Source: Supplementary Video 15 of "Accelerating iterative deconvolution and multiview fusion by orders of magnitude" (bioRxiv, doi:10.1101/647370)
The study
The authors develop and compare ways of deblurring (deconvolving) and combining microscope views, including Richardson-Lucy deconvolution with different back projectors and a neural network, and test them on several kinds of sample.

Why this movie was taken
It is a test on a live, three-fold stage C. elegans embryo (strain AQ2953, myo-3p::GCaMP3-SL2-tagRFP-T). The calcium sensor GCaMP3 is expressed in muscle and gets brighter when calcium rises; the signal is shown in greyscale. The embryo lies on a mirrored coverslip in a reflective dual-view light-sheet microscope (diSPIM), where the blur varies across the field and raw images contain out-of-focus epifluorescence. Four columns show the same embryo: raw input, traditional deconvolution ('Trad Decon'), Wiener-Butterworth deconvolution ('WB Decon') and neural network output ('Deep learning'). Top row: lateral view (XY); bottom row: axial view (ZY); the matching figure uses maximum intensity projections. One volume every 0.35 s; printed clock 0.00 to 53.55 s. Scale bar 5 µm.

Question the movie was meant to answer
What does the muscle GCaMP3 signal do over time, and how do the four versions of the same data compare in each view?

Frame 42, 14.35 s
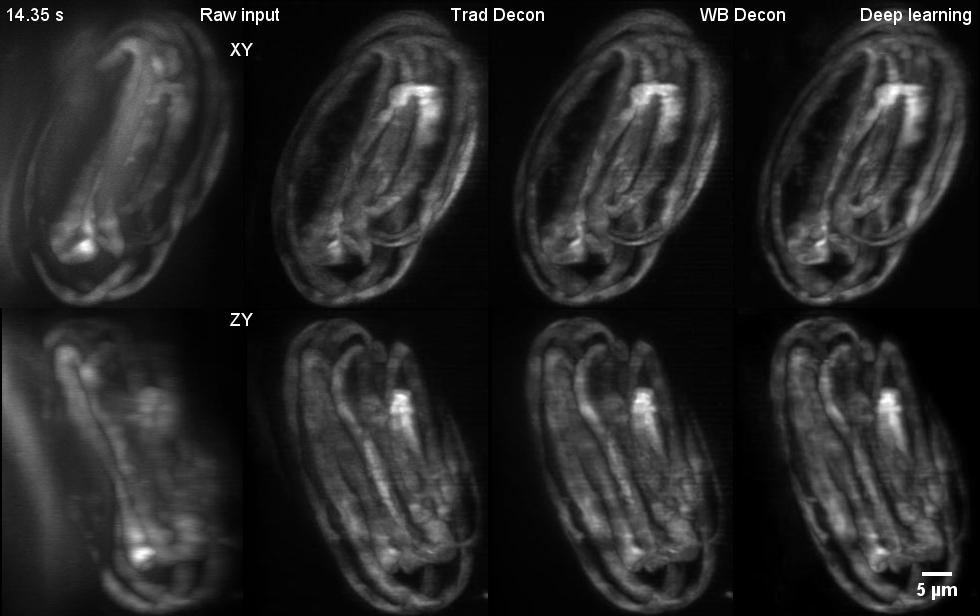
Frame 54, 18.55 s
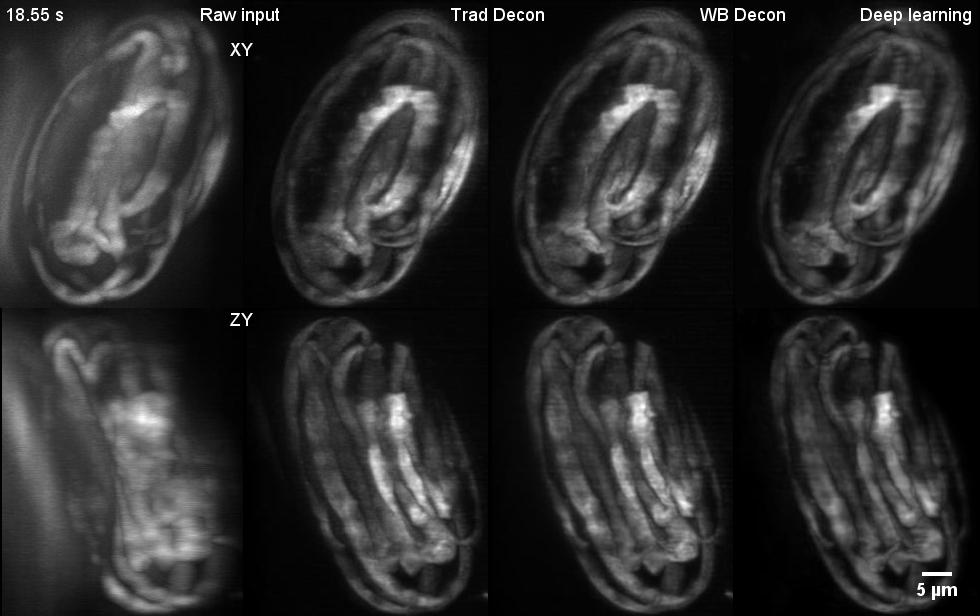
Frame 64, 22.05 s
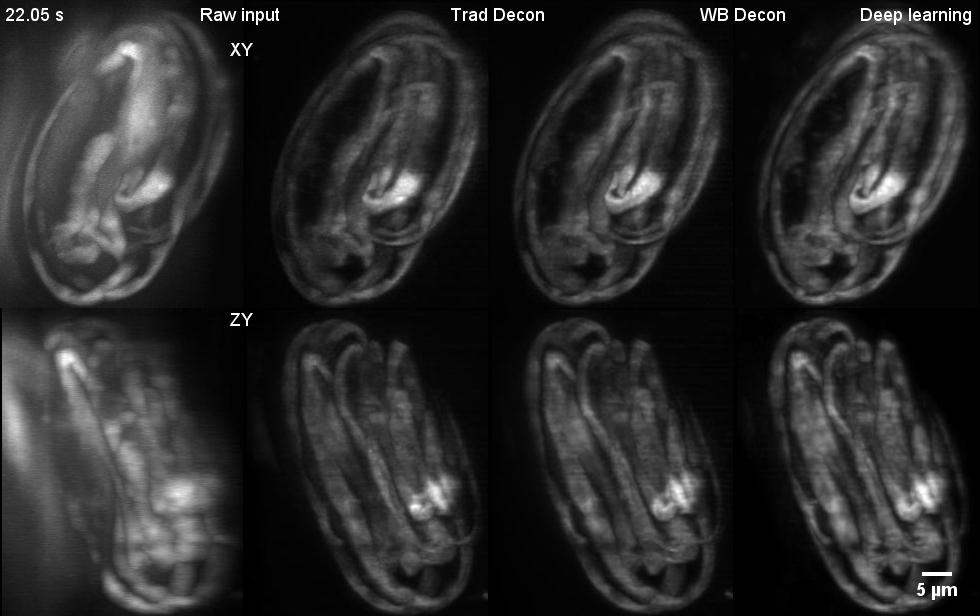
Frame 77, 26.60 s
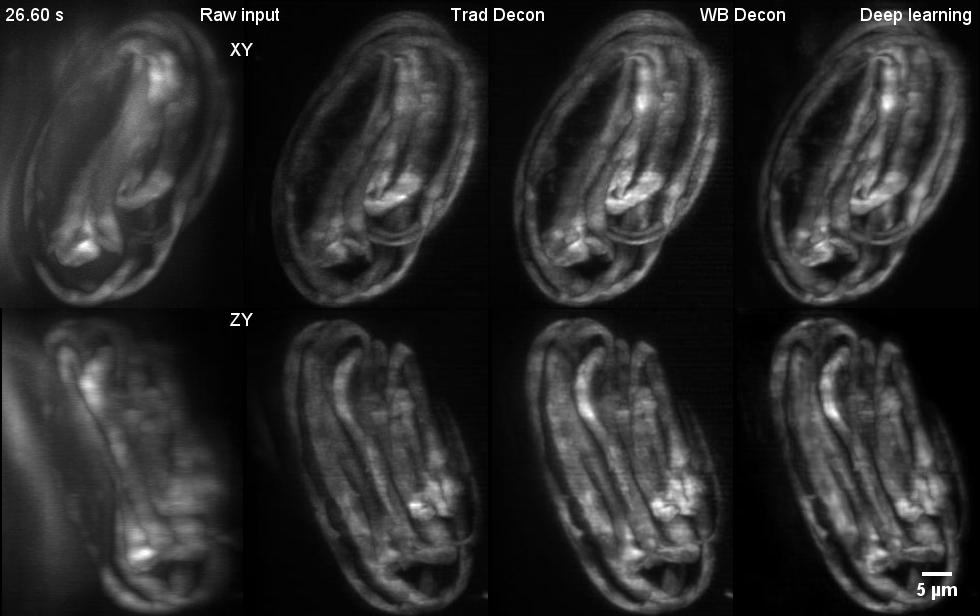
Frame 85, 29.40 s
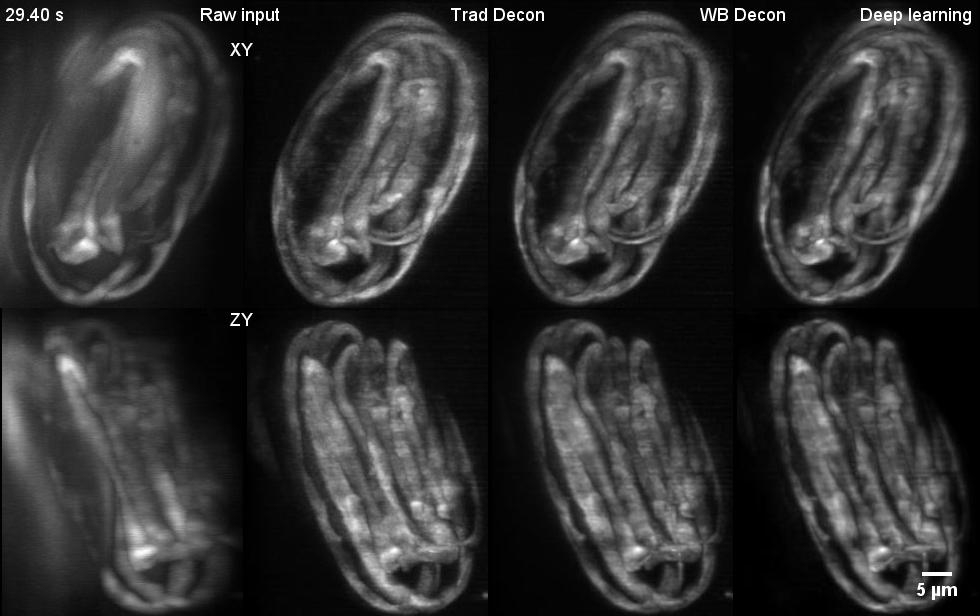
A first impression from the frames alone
Two modes of calcium activity: fast pulse trains in outer flank muscle, multi-second plateaus in inner-fold muscle. One flank pulses at about 11.9, 13.3, 15.05, 16.1 and 17.15 s. Much later the opposite flank bursts at about 32.9, 34.65-35.0 and 36.05-36.4 s, again about 1-2 s apart. The inner loop, the arm, the compact focus and the far-end focus instead stay bright for several seconds. A similar interval on both flanks suggests a shared property rather than one odd cell. Inference: motor drive, body region, or stretch on the outside of a fold versus compression inside could set the mode. At 0.35 s per volume the pulses are only coarsely sampled, and inner sites overlap more in projection, which could smooth pulses into plateaus.

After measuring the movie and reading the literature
Embryo muscle calcium pulses are not flank-only
Muscle patches on both flanks of one folded worm embryo flash 3-5 times, about 1-3 seconds apart, on top of a slower rise; inner patches also show repeated peaks, on average perhaps shallower, so a clean split into pulsing outer and steady inner muscle is not supported.

What cannot be tested comes first. This is one embryo in the paper's only muscle calcium movie, shown as projections, with no tagRFP ratio and no cell identities. Cause is untested, and a systematic survey partly went against my first reading.

The flank pulses are seen in 2 of 2 flank patches. On the right, a block about 10 um long peaks at 11.9, 13.3-13.65, 15.05, 16.1 and 17.15 s; on the left, another peaks at 30.1, 32.9, 35.0 and about 36.4 s, and again at 45.85 s. The reader missed the 30.1 s and 45.85 s events. The 15.05 s pulse is not a separate peak in some raw measurements, and weaker pulses are within the largest excursion of the quiet-rim control. Panels look rescaled frame by frame, but the trains survive gain correction, are confined to one block, and recur in the axial view. Columns are not independent: they share photons, and 100 of 155 volumes trained the network.

The proposed contrast does not hold as a clean split. Flank pulses ride on a baseline raised for 8-9 s. The far-end focus, which the reader listed as steady, has four peaks in 4 of 4 columns, although its troughs are shallower than both flanks in 4 of 4. To avoid choosing sites by hand, I surveyed the whole lateral view. Among 34 larger clusters, 14 of 14 outer and 16 of 20 inner had repeated peaks; 12 of 14 outer and 10 of 20 inner had deep troughs. The median difference (0.37 against 0.25, uncorrected p=0.022) points the reader's way, but disappears in raw data (p=0.41), with other cut-offs (0.07, 0.12) and with all clusters (0.17). The second hook event remains smoother than simulated overlap predicts; the first is smooth in only two of four columns.

So the distributions overlap. The best reading is a continuum: burst-like episodes whose calcium sums, with trough depth depending on site, overlap and sampling. A weak graded outer/inner tendency is possible. Stretch, motor drive or body region as a cause is speculation, and similar spacing on the flanks is not close enough to argue for a shared clock.

The source preprint shows only stills and the movie and speaks of calcium waves. The nearest opened paper, PMC5682293, reports waves and dF/F rise and decay in this preparation. Bursts with plateaus are known electrically in body muscle, on faster scales; linking them to this signal is inference. What is left as new is the timing at two patches in one embryo, and an earlier embryo calcium paper I could not read may already contain it.

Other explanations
(1) Strict two modes, outer pulses/inner plateaus: about 8%. For: smooth second hook event, deep flank troughs. Against: 10 of 20 inner clusters reach depth 0.25, 16 of 20 have repeated peaks.
(2) Graded tendency for outer muscle to have deeper troughs, biological (drive, region, stretch): about 22%. For: a check at 25 px. Against: absent in raw (p=0.41), not robust to cut-off or cluster size; projection overlap predicts the same direction. Stretch and motor drive have no test here.
(3) Display rescaling making the flank pulses: about 2%. Rescaling is real, but pulses are local, survive correction and recur in ZY panels.
(4) Motion or contraction as sole cause: about 3%. Right-flank position fixed within 1-2 px apart from a 3-4 px shift late in the burst in WB, while brightness more than doubles. Not excluded as a contribution; no tagRFP ratio.

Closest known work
Nearest opened: PMC5682293 (passages, figures not seen), same strain and microscope, probably the preprint's 'previously published' dataset (inferred). Same: embryo muscle calcium waves, dF/F rise and decay, 350 ms lag between sites. Left as new: the timing of repeated peaks at two flank patches and the outer/inner comparison, in one embryo.
PMC8937234 (opened): spontaneous action-potential bursts (~10 per burst, 0.1 Hz) and plateau potentials in wild-type body muscle. Differs: electrophysiology, not embryo calcium; plateaus defined as >150 ms.
PMC11781704 (opened): burst and regular modes, bursts with sustained depolarisation. Differs: voltage, 4.7 Hz.
PMC9448323 (opened): embryo behaviour and RIS calcium; no muscle trains in passages read.
Ardiel 2017 Biophys J (ref 16 of PMC5682293): not found, unread; could contain the same result.

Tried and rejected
Fast-variation maps were dominated by moving edges and early posture change. Large inner boxes mix structures; raw arch traces disagree with deconvolved ones, and the raw arch-top depth of 0.97 is not trusted. My first version called all hook events smooth; corrected, since 2 of 4 columns give two peaks in the first. It rested on hand-picked sites; a check was added and weakened it. A shared clock on both flanks was dropped: left intervals 2.8, 2.1, 1.4 s (raw), right 1.05-1.75 s (WB). Searches for Ardiel 2017 failed; a guessed id was unrelated.

